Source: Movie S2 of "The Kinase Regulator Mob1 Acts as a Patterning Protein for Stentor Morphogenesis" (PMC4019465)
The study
The authors test whether RNA interference by feeding works in the giant single-celled ciliate Stentor coeruleus (about 1 mm long, normally wine-glass shaped when extended), and use it to ask what the conserved kinase co-activator Mob1 does in cell shape, division and regeneration. Cells eat bacteria that express double-stranded RNA against the chosen gene.

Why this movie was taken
It is one of a set of three comparing RNAi vectors that carry the nearly full-length Mob1 sequence or only one part of it, as a check on targeting specificity. These living cells were fed the vector with the first part (positions 40–356) for 5 days. Brightfield on a stereoscope, in a nine-well spot plate; single field, several free cells, no fluorescent marker. Individual structures, debris and the thread-like object are not labelled. Scale bar 500 µm; the printed clock runs from 0 to just under 60 s over 100 frames.

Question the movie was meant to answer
What do the shape and behaviour of the cells look like after 5 days of feeding with this partial Mob1 vector?

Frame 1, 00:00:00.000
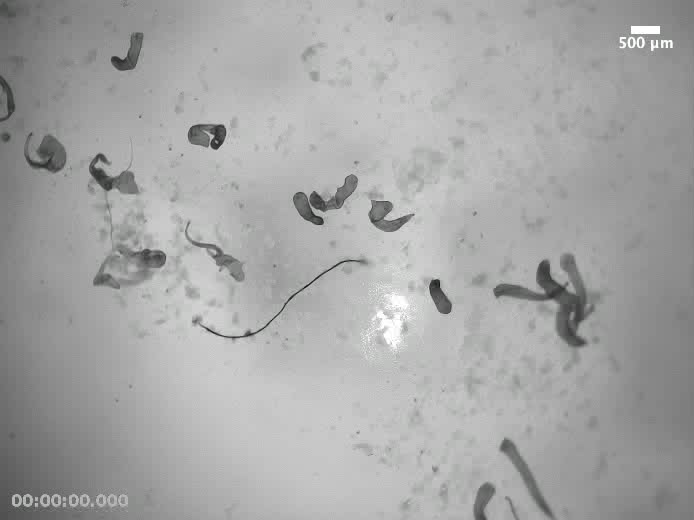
Each Stentor is a single cell with a strong head-to-tail axis: a band of membranelles around the mouth at the anterior end sweeps in food, and a tapering posterior ends in a holdfast. Ciliary rows and their microtubule bundles run lengthwise under the cortex and support extension, while contractile myonemes can shorten the cell within milliseconds. Here the cells have eaten bacteria making double-stranded RNA against the first part of Mob1, which should direct their own RNAi machinery to destroy that mRNA. Mob1 partners NDR/LATS-type kinases in other eukaryotes, so the test is whether its loss disturbs how one cell keeps its shape and polarity.

After five days, few cells have the normal wine-glass form. Many are bent or curled cylinders, some about 0.6 mm long, and several draw out into thin, twisted tails; one straight cell reaches at least 1.5 mm with little flare at its front. One thin-tailed cell in the debris also seems to bear short side projections, which could be small outgrowths or folds. A many-armed group could be one cell with extra axes or several cells anchored together; this frame cannot decide. Swimming or contraction could explain some short, bent shapes, but less easily the irregular tails. The long thread is probably a fibre. Motility cannot be judged yet, and no control is shown.

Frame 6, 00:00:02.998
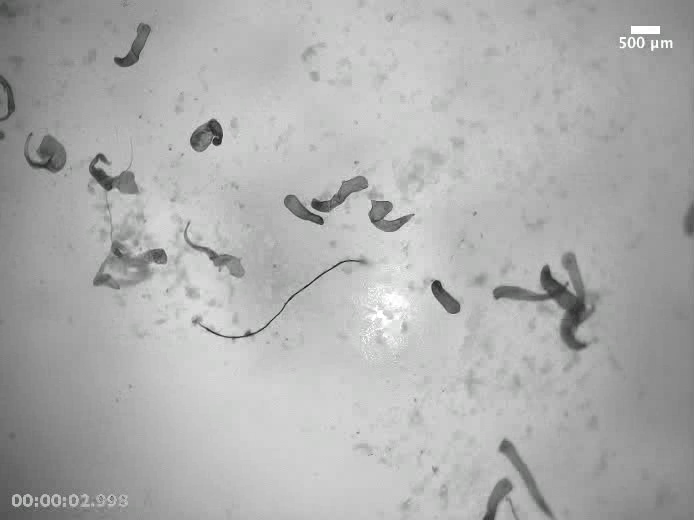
The cells are alive and their cilia still drive them. One swimmer curves into the field at its edge, near the many-armed group, and is already turning out again; it moves at roughly 0.5-0.7 mm/s, so body cilia still propel at least some cells after five days of feeding. Others mostly turn or flex in place: the folded cell rolls into a tighter curl, while the two central neighbours, still clearly separate cells, swing and straighten somewhat. Part of each bent outline is therefore posture and viewing angle rather than fixed deformity. The thin-tailed cells barely move and keep their twisted shapes, perhaps because they are anchored, which makes a passing swimming posture a weaker explanation for them.

In the many-armed group, the darker bodies shift while the paler arms stay nearly still, favouring several overlapping cells without ruling out one flexible, multi-axis cell. No cell shortens abruptly, so myoneme contraction does not account for these changes.

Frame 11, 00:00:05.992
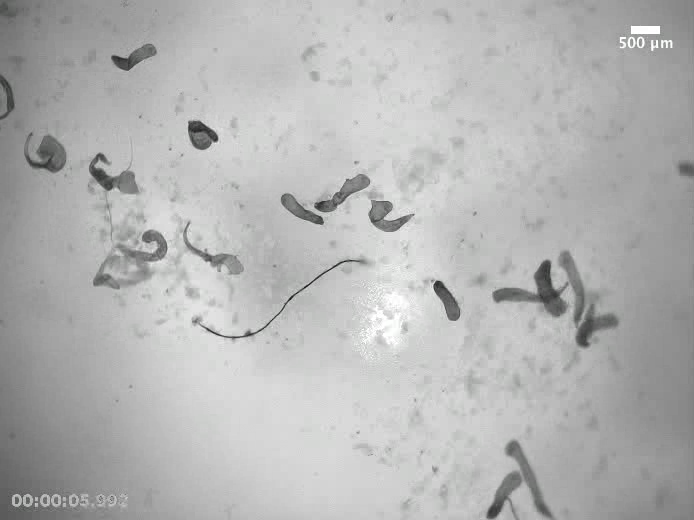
The many-armed group is now resolving into separate cells, so the earlier idea of a single cell with many axes no longer holds for the group as a whole. The dark upper body swings its lower end clear of its neighbour and a gap opens. This uncovers a slender, paler cell about 1.2 mm long, running down to a hooked body whose other part swings outward. Whether that lower body is one cell or two is still unclear, and the upper body still overlaps the arm beside it.

In the debris, one cell's free end, until now compact as if pointing toward the viewer, swings sideways within about 1 s and shows as a hook, while its narrow base shifts much less. The hook was therefore probably already bent and has turned into view. Ciliary torque is the likely driver, and the bend is a flexible posture, not a fixed defect. The top cell and the folded cell keep turning, while the thin-tailed cells hold their twisted shapes, leaving those tails the better candidates for lasting deformity.

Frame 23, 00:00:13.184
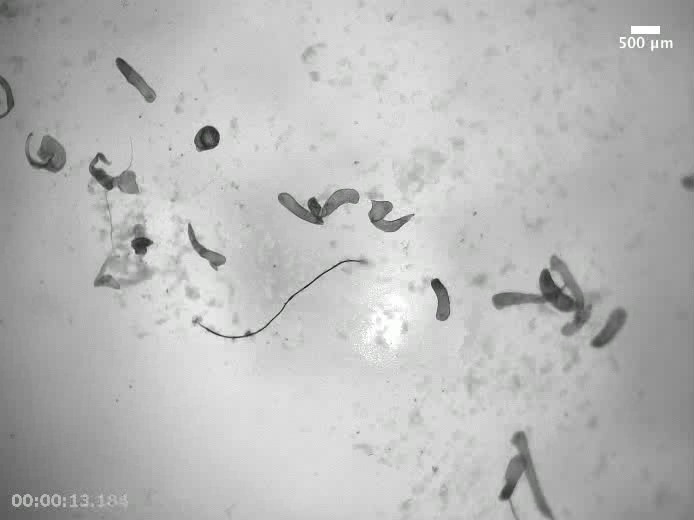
One thin-tailed cell in the debris shortens from about 1.3 to 0.9 mm in at most 0.6 s, between 6.0 and 6.6 s, then stays short to the end of the interval. Its tail tip nearly keeps its place while the broad end is pulled toward it, the stalk thickens and the whole cell darkens. This fits myoneme contraction in a cell anchored by its holdfast; the sampling is too coarse to show millisecond speed. It remains a tapering body rather than a ball, so the contraction looks incomplete. Normal Stentor re-extend slowly, with time constants of about 16-40 s (PMC9663998). So I was too quick to treat this thin tail as fixed: it was partly an extended state. The other thin-tailed cells still hold their twists.

In the larger group, the hooked lower body straightens into a single rod of about 0.8 mm and moves clear, so its hook was posture. The top cell also straightens. The two central neighbours draw together until their dark narrow ends overlap. The folded cell rolls into a ball, and the hooked debris cell doubles over and then looks compact, probably tilted end-on. These changes take seconds, suggesting ciliary turning and flexion. Even straightened, the rod and the top cell are cylinders without an obvious wine-glass flare.

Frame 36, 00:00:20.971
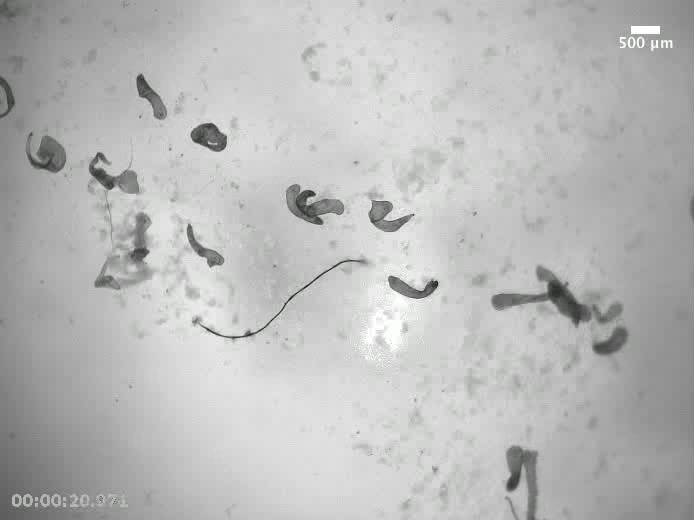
The cells keep bending and reorienting over seconds, as expected of a flexible cortex driven by working cilia. The lone cell beside the fibre pivots about its dark end, which stays nearly in place while the free end sweeps round; most of the swing takes about 3-4 s and leaves a J-shaped body. That end is probably held by a holdfast or stuck to the substrate, with ciliary torque turning the rest.

The two central neighbours slide across each other, so by the end of the interval they look like one compact, multi-armed body. In the larger group, a small hooked cell pulls free beside the rod that left earlier, so the lower mass held at least two cells. The dark upper cell closes back onto its slender neighbour. The compact debris cell lengthens gradually to about 0.7 mm, fitting uncurling or tilting back into view.

The front of the long straight cell draws back about 0.3 mm, mostly within 1.2 s. Partial contraction is possible, but tilting is too, as its posterior lies outside the field. The contracted thin-tailed cell stays short about 14 s after shortening, too early to say that re-extension has failed, and most other twisted tails persist.

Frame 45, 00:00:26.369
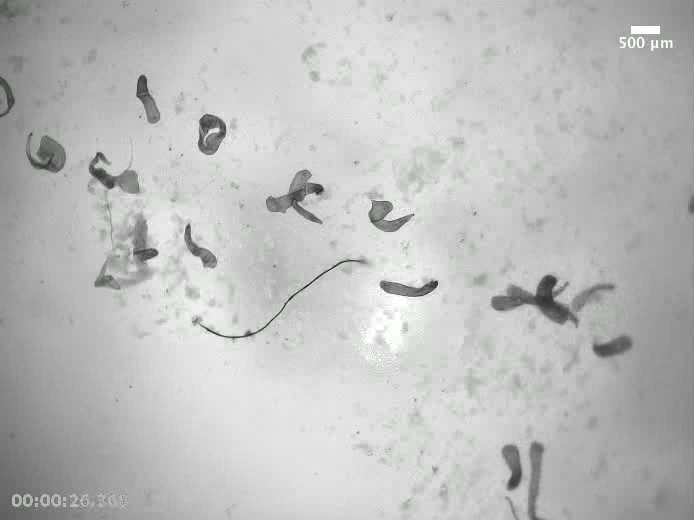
The cells are still bending and turning over seconds. The clearest mover is the central multi-armed body, which is two crossing cells that lay side by side earlier. The cell with the dark, knotted narrow end swings its broad arm through roughly half a turn, from one side of its partner to the other, mostly within 3 s. The partner stays nearly in place, and its two ends now show as the upper arm and the slender lower arm. Extra axes are therefore not needed to explain the branching. Ciliary torque on a cell held near its narrow end probably drives the swing.

In the larger group, the small hooked cell uncurls over about 4 s into a slender arc of roughly 0.8 mm, so its compact shape was also posture. The paler upper cell swings about its narrow end until its front lies almost along the group's broad arm, so two cells begin to look like one. The lone cell by the fibre partly straightens its J while its dark end stays put, consistent with anchorage. The folded cell briefly pushes out a lobe, then closes into a ring again.

No cell contracts abruptly, and most twisted-tail cells hardly change.

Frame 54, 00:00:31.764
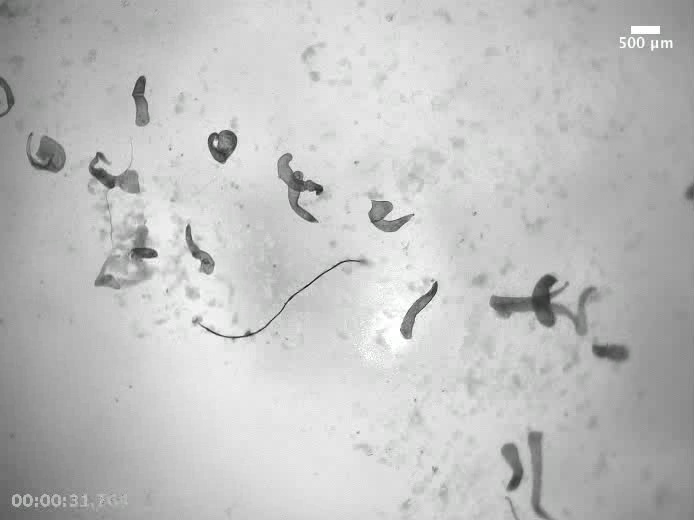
The central pair keeps turning and still mimics one branched cell. The cell with the dark, knotted narrow end swings its broad arm up past its partner's front over about 3-4 s, until that arm happens to line up with the partner's slender tail as if they were one sinuous body. The partner's front meanwhile recedes gradually to a small lobe, better explained by tilting end-on than by abrupt myoneme contraction. Both narrow ends hardly move, so holdfasts probably anchor them while ciliary torque turns the broad parts.

The lone cell beside the fibre again pivots about its dark end, by some 60°, mostly in the last 3 s, strengthening the case for attachment there. In the larger group, the slender arc curls into a hook. The long straight cell's front advances about 0.2 mm, by slow re-extension or drift. Most twisted-tail cells remain unchanged.

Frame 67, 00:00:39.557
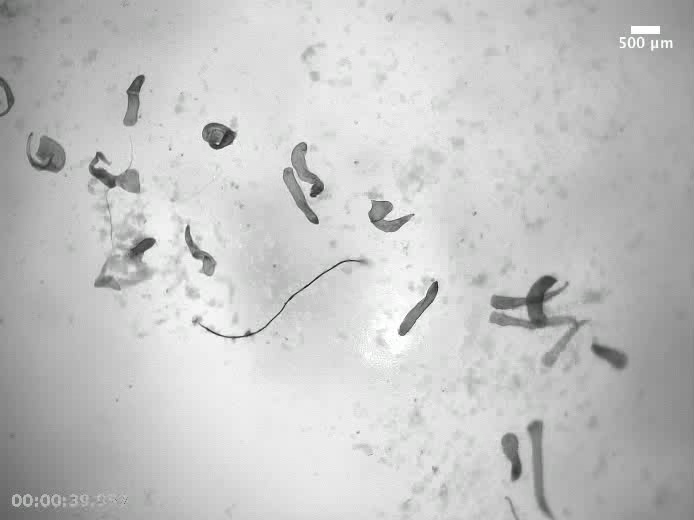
The central pair comes apart within about 2.5 s, confirming two cells and no extra axis. One straightens to about 1.1 mm and its free end swings away, then partly back, while the tapered tip stays put. This fits holdfast anchorage with ciliary torque turning the body. Its partner keeps a bent body and knotted dark end.

In the larger group, the broad arm divides again into two parallel cells as the paler one moves off its neighbour, and the hooked cell uncurls and sweeps downward. Two of their slender ends converge near one point, perhaps a shared attachment site. Branching here therefore comes largely from crowding.

The long straight cell shows a slight flare: its front cap is about 0.27 mm wide on a shaft of about 0.2 mm. Its front is therefore marked out, but far from a wine-glass. The separated central cell lacks even that, so abnormal form remains after the overlap is resolved. The folded cell stays coiled while turning, and the twisted-tail cells hardly change.

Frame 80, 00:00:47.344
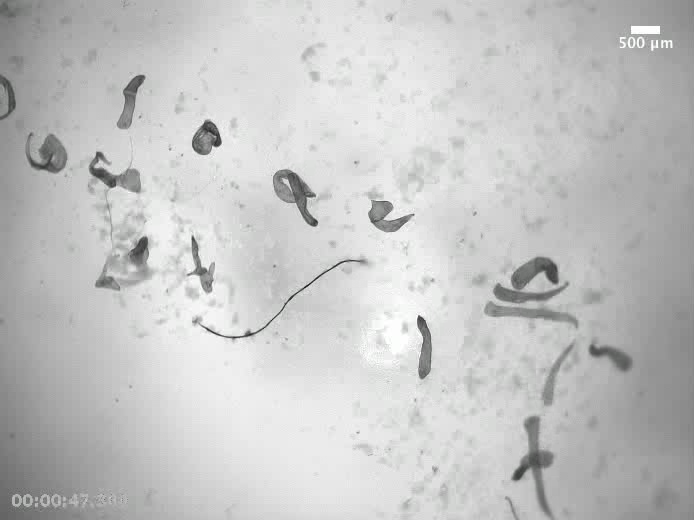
The larger group has now come apart almost entirely into separate cells, so its branching came from overlap. The dark cell lifts off its slender neighbour over about 5 s and stays arched. The two tapered ends that met near one point also separate, by about 0.3 mm, so a shared attachment there was temporary or only apparent. The reverse happens nearby, where a short cell swings over the long straight cell and makes a cross.

The lone cell beside the fibre moves off with its dark end, which shifts about 0.6 mm, mostly between 43 and 46 s; I called that end anchored, but any attachment was temporary. Holdfast release and ciliary gliding are the likely causes.

In the central pair, the partner's broad part crumples and then curls round the straight cell into a loop, while the straight cell's tapered tip stays put, again suggesting local anchorage. The shortened thin-tailed cell in the debris turns and shows a short spine on one side and a lobe on the other. It already carried short side projections before it contracted, so these are less likely to be folds made by shortening and may be outgrowths. Resolved cells still lack a clear wine-glass form, though several bend freely.

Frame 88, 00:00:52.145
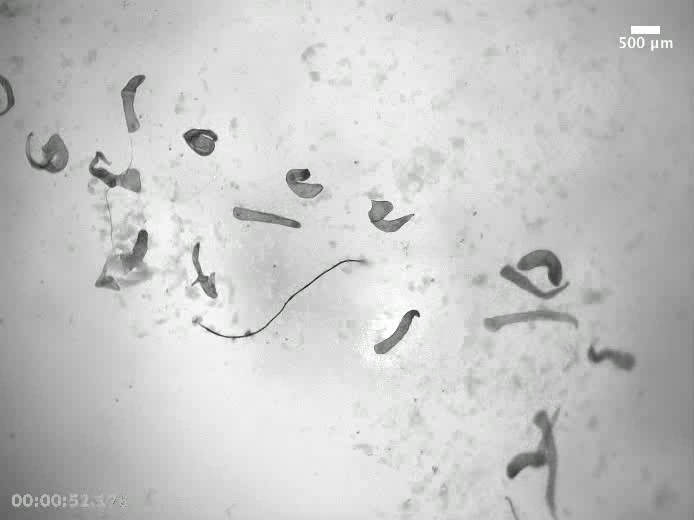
The cells can still let go and swim, with the narrow end trailing. In the central pair, one cell swings out of the loop by about 50 s as a straight, tapering rod of about 1.1 mm. It turns about its narrow tip, then in the last 0.6 s moves off broad end first, carrying the tip about 0.2 mm. I read that tip as anchored; any attachment is now released, leaving cilia to drive the cell at roughly 0.4 mm/s. Its partner stays tightly curled.

In the larger group, the slender arc similarly glides about 1 mm with its thin end trailing, until it overlaps the long straight cell and again mimics branching. So at least these two cells keep a working anterior-posterior direction of movement, though the rod lacks an evident flare.

The lone cell swings about its dark end, which hooks over: renewed attachment or simple turning would both fit. The V-shaped cell and most twisted tails hardly change, so they remain better candidates for lasting deformity.

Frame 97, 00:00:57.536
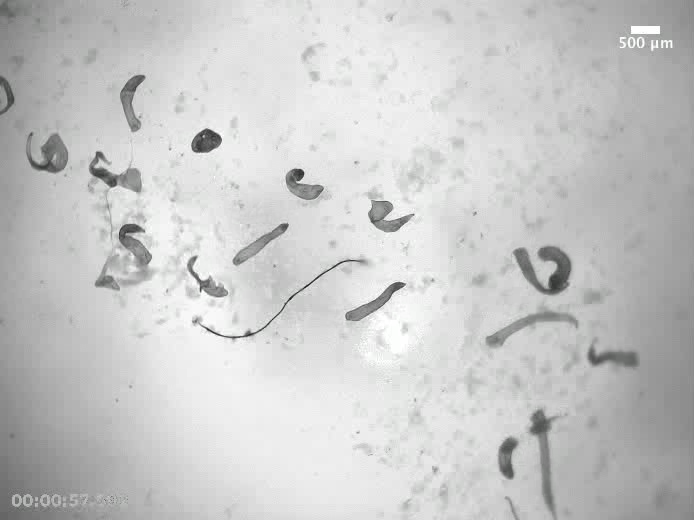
Swimming and flexible bending persist to the end of the interval, while a wine-glass form is still lacking. The lone cell moves off broad end first, its front travelling nearly 1 mm by about 55 s. Its dark hook then opens into a pointed tail that trails and shifts too, so renewed attachment there now looks unlikely. The central rod's glide is brief: from about 54 s its broad end swings some 60° about its nearly stationary narrow tip, fitting renewed holdfast contact or ciliary turning in place.

The short dark cell separates from the long straight cell by about 55 s, removing another false branch. The slender glider that arrived earlier stays: it bends back on itself and gathers into a compact knob at the straight cell's front, with its thin tail still projecting. In the larger group, the arched dark cell curls into a C, and a debris cell hooks over within seconds.

The V-shaped cell and most twisted tails persist. The shortened thin-tailed cell keeps its side projections as it bends, and it had short ones before contracting, so real outgrowths are more plausible. In other work, Mob1 loss first disturbs proportions and then adds posterior-like protrusions (PMC13254835), which would fit, but without a control here the cause remains unproven.

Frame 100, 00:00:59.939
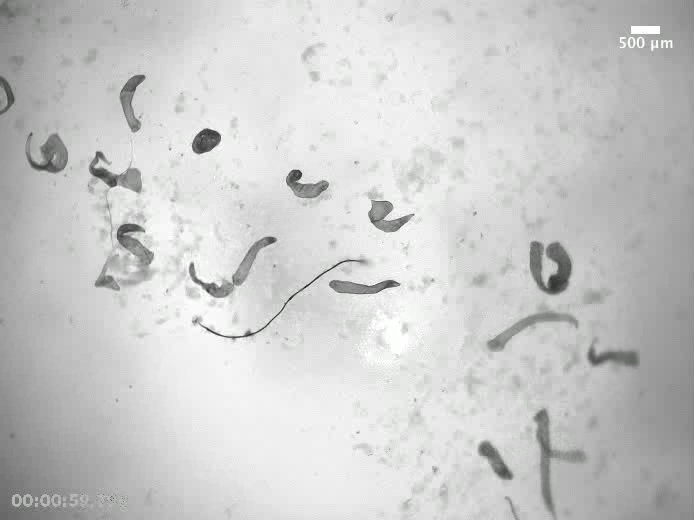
The cells keep swimming and changing posture, so the movie ends with motility preserved but no clear wine-glass form. At the front of the long straight cell, a side arm of about 0.6 mm extends from the knob within about 2 s as the thin tail beside it draws in. The slender glider is therefore most likely uncoiling and sliding out across the straight cell, not a branch growing; the stripes on this arm come from movement, not ciliary rows. Beside it, a short curved cell straightens.

The central rod glides about 0.3 mm broad end first, its narrow tip trailing, so any renewed holdfast contact was brief. It stops against the cell with side projections, making another false branch. The lone cell swings its front about 0.6 mm while its pointed tail shifts only 0.1 mm, as ciliary torque could produce.

The V-shaped cell and most twisted tails persist. The thin-tailed cell, about 53 s after shortening, remains near 1 mm and has not regrown its long thin stalk. All this is consistent with disturbed shape control after partial-Mob1 RNAi, but this movie alone cannot establish targeting specificity or cause.

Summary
Stentor normally organises one cell along a head-to-tail axis: cilia propel it, a holdfast anchors it, microtubule bundles support extension and myonemes shorten it. After five days of partial-Mob1 RNAi feeding, many cells were elongated, bent or twisted (0 s), yet cilia still drove swimming at roughly 0.5-0.7 mm/s by 3 s. One thin-tailed cell shortened from about 1.3 to 0.9 mm between 6.0 and 6.6 s, probably by myoneme contraction, and was still near 1 mm at the end.

Apparent branching came largely from overlap. The larger group began separating by 6 s and had almost entirely come apart by 47 s. The two central cells lay side by side at first, crossed from about 18 s and parted again by 34 s. Cells pivoted about narrow ends that looked anchored but later moved: the lone cell at 43–46 s, the central rod near 52 s. Cells glided broad end first with the narrow end trailing, so front-back movement persisted. Several bent shapes straightened; the V-shaped cell and most twisted tails did not.

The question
Largely yes for shape and behaviour. Most cells are long, bent or irregular but have a single axis; none shows a full wine-glass form, the long straight cell has only a slight flare, and many still bend, turn or glide. The 0 s frame shows the range of shapes; 13 s and 32 s show that much bending is posture; 47 s shows separated cells still lacking a clear flare; 60 s confirms continued motility. Swimming Stentor are normally cone-shaped rather than trumpet-shaped (PMC9663998), so missing flare alone is weak evidence; length and twisted tails are stronger. In the companion movies, the second-part vector also gives long, single-axis cells, described there as elongated, while the full-length vector gives the medusoid form with many protrusions. These cells look closer to the elongated form. Mob1 loss is reported to give elongated, curved cells and cells with multiple posteriors (PMC4019467). Two non-identical sequences giving similar shapes supports specificity, but none of the three movies is an untreated or unrelated-gene control, and none measures knockdown.

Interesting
1. The V-shaped cell holds the same outline for 60 s, and several twisted cells change only slightly, while others move. They could be severely deformed, stuck or dying; I am sure of the stillness, not its cause. Higher magnification of ciliary beating, viability dye and longer tracking would separate these.

2. The thin-tailed cell carries short side projections before it contracts, and a spine and a lobe are plain from about 43 s to 58 s. They are therefore not simply folds left by contraction and could be the first extra posterior-like outgrowths of the medusoid form; confidence is moderate that they belong to the cell and low on their identity. Following single cells for a day, with tubulin and centrin staining in RNAi and control cells, would test this. Its failure to regain its thin stalk in 53 s is weaker evidence, since normal re-extension takes tens of seconds.

3. Elongated cells glide with a trailing narrow end, so shape may be disturbed while movement polarity survives. I am fairly confident for at least three cells. The lone cell and the rod often show a dark spot near the leading broad end, possibly the mouth or contractile vacuole, but oral ends are unresolved. Tracking cells, then staining oral membranelles and ciliary rows, across feeding days and with control vectors, would show whether anatomical polarity also survives.

